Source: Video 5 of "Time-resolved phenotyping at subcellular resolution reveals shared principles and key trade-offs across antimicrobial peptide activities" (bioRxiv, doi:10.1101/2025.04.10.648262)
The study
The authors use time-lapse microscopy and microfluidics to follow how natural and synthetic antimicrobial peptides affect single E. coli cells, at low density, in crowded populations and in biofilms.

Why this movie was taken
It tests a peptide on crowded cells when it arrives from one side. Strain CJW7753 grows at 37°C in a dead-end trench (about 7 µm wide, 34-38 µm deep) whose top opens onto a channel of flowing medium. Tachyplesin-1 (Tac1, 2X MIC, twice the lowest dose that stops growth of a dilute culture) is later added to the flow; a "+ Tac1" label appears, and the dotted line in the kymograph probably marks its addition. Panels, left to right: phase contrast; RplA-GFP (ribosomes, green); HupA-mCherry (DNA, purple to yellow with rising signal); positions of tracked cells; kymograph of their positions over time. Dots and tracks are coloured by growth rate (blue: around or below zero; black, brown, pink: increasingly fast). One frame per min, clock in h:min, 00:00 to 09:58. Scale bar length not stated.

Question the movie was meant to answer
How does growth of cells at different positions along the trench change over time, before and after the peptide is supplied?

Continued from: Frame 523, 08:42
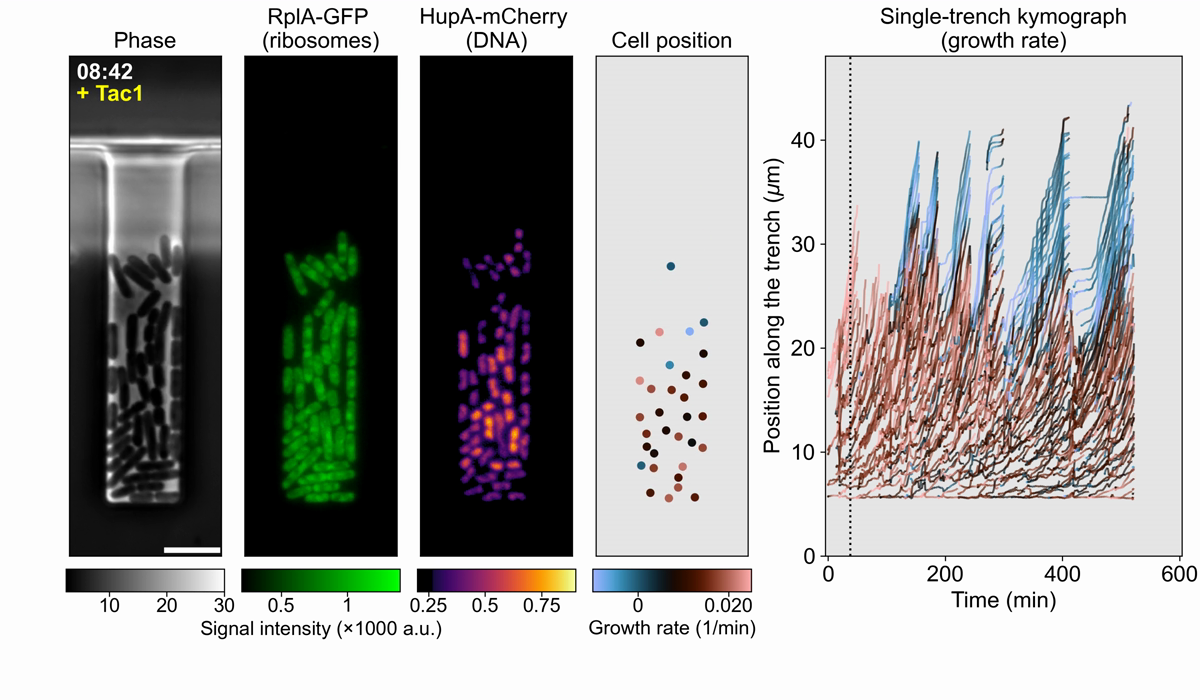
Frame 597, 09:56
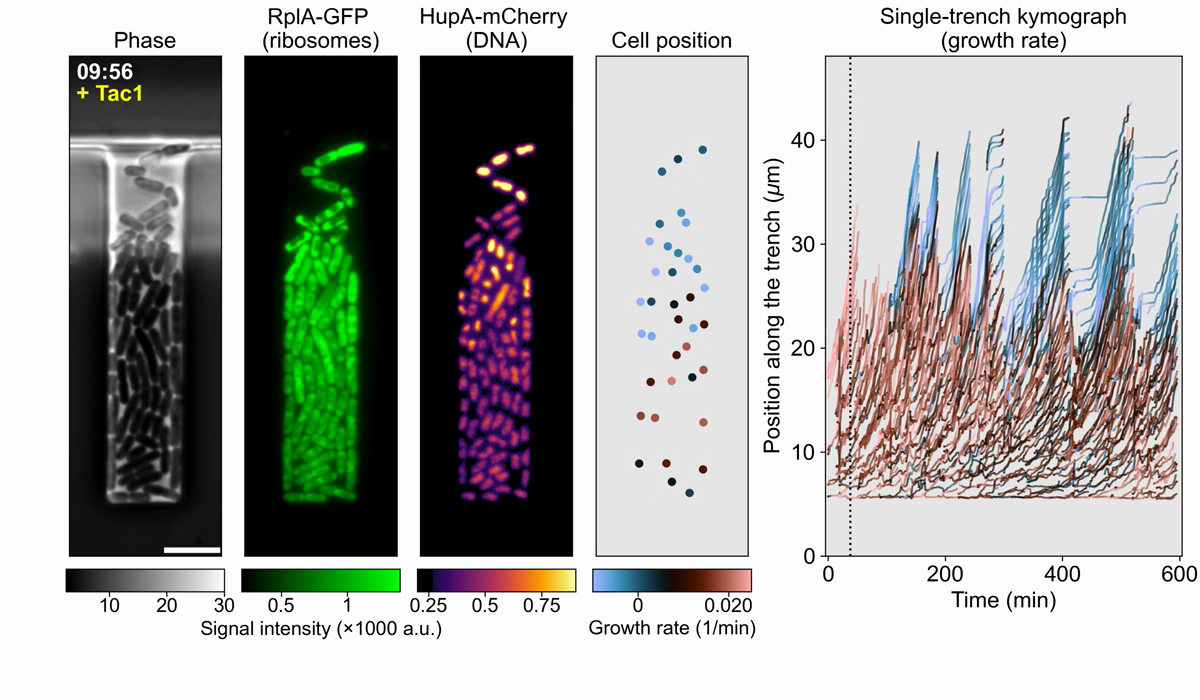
The population builds a seventh arrested cap, topped by a chain of cells that buckles as the growing interior pushes from below. By 08:54 a few more rods have left, and some lodge near the mouth, most likely pulled from the displaced band. Already shrinking, they gain intense HupA-mCherry by 09:07-09:19 while keeping RplA-GFP, repeating the unshielded course.

The chain's tip barely moves through 09:31. As the packed front then advances several micrometres, the rods fold into a zigzag without separating. Growth is therefore compressing a chain held at its tip, and cohesive cell ends probably act as hinges. At this stage the cap resists pushing rather than being pulled by flow.

By 09:56 near-zero or negative growth extends down to about 21 µm, while most tracked cells below still grow with dim nucleoids. Arrested cells differ: narrow ones beneath the chain have banded ribosomes but only moderate HupA-mCherry, so intense nucleoid signal does not mark every arrested cell. The cap has not shed after 74 minutes.

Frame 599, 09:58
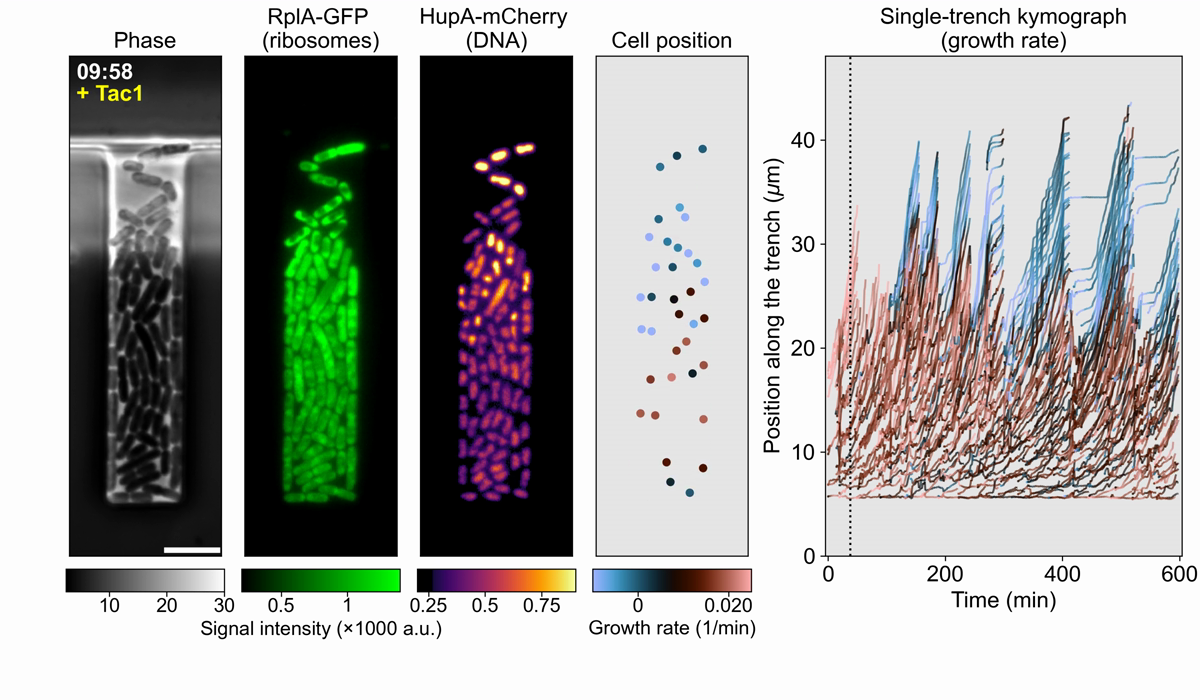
The seventh cap stays attached, and the interior keeps compressing the chain. Over two minutes the chain's tip hardly moves, while its hinges and the cells beneath it ride outward about 0.3-0.5 µm, tightening the zigzag. No further cells visibly stop growing.

The push comes from below. Cells near the closed end move 0.1 µm or less, those around 13 µm about 0.25 µm and those around 17 µm about 0.3 µm, but cells from about 20 µm to the chain's base move nearly together, at 0.4-0.6 µm. The arrested zone therefore adds little length and is carried as a block, which supports the growth-rate estimates. Arrest still reaches deepest along one wall, whereas a few central and opposite-wall cells grow slowly as far out as 25 µm.

As recording ends, more than nine hours after Tac1 entered the flow, deep cells still grow with dim nucleoids. Continued growth here depends on position, probably because sacrificed outer cells bind peptide and growth replaces each cap that is lost.

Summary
An *E. coli* population in a dead-end trench forms a self-renewing column. Deep cells grow and push the others toward the mouth, where nutrients and Tac1 enter. Growing cells at the front are lost repeatedly, once before Tac1 (00:38) and several times until about 01:44. The first cells at or below zero growth appear at 01:45-01:50; after that the column holds together, and by 02:30 an arrested cap covers a growing interior. Cap cells shrink slightly and mostly keep RplA-GFP; in many, HupA-mCherry becomes intense, suggesting compact nucleoids.

The interior pushes each cap to the mouth, where six are shed, often with growing neighbours: at 02:36, 03:08, 04:03, 05:01, 06:53 and 08:42. Intact stragglers indicate detachment rather than lysis, probably through growth pressure and flow drag. After each loss, newly exposed cells stop and the interior refills the trench. A seventh cap remains at 09:58. Outer cells probably bind peptide and shield those behind.

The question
Partly. The movie clearly shows the growth pattern for one trench. Before Tac1, tracked cells near the mouth grow fastest (about 0.024 per min) and deeper cells more slowly (about 0.015; 00:37). Afterwards the outer end of this gradient reverses: cap cells are at or below zero, cells behind them grow fastest, and those at the closed end mostly grow slowly (03:06, 08:00). The boundary shifts with time and reaches deeper along one wall, to about 21 µm by 09:58, yet growth persists below it. Why is not settled here: peptide is not imaged, there is no untreated trench, only some cells are tracked, and viability is untested. Companion movies support shielding: fluorescent LL-37 fills an empty trench but accumulates in the outer cells of packed ones, whereas PR-39 stops growth along a whole trench.

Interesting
1. Growth usually falters before HupA-mCherry intensifies, often by 5-20 minutes (02:34, 02:41-03:06, lodged rods after 06:54). Nucleoid compaction may follow arrest rather than cause it. RplA-GFP usually stays, but that does not exclude permeabilisation, and one wall-side cell arrested at 03:08 lost it around 04:05-04:30 while keeping HupA-mCherry. I am fairly sure of the order, not the cause. A permeability dye, labelled Tac1 and a non-peptide growth inhibitor would help.

2. Arrested cells hold together: losses of single front cells stop once the cap forms, strands hang in the flow (04:41-05:00, 08:32-08:41) and a chain buckles without separating (09:31-09:58). Cohesion is likely; whether Tac1 promotes it is a guess, since incomplete division could also link cells. Comparing untreated trenches, flow rates and adhesin mutants would separate these.

3. First arrest took about 70 minutes, but newly exposed cells stopped within about 5-15 minutes after the first four sheddings. Slow delivery probably explains part of this: in the companion LL-37 movie, peptide reached the channel about 13 minutes after the label and kept accumulating in cells. Repeated early loss of front cells, or sublethal peptide already in sheltered cells, could explain the rest. Imaging labelled Tac1 with an inert tracer, and removing a cap mechanically before peptide arrives, would test this.

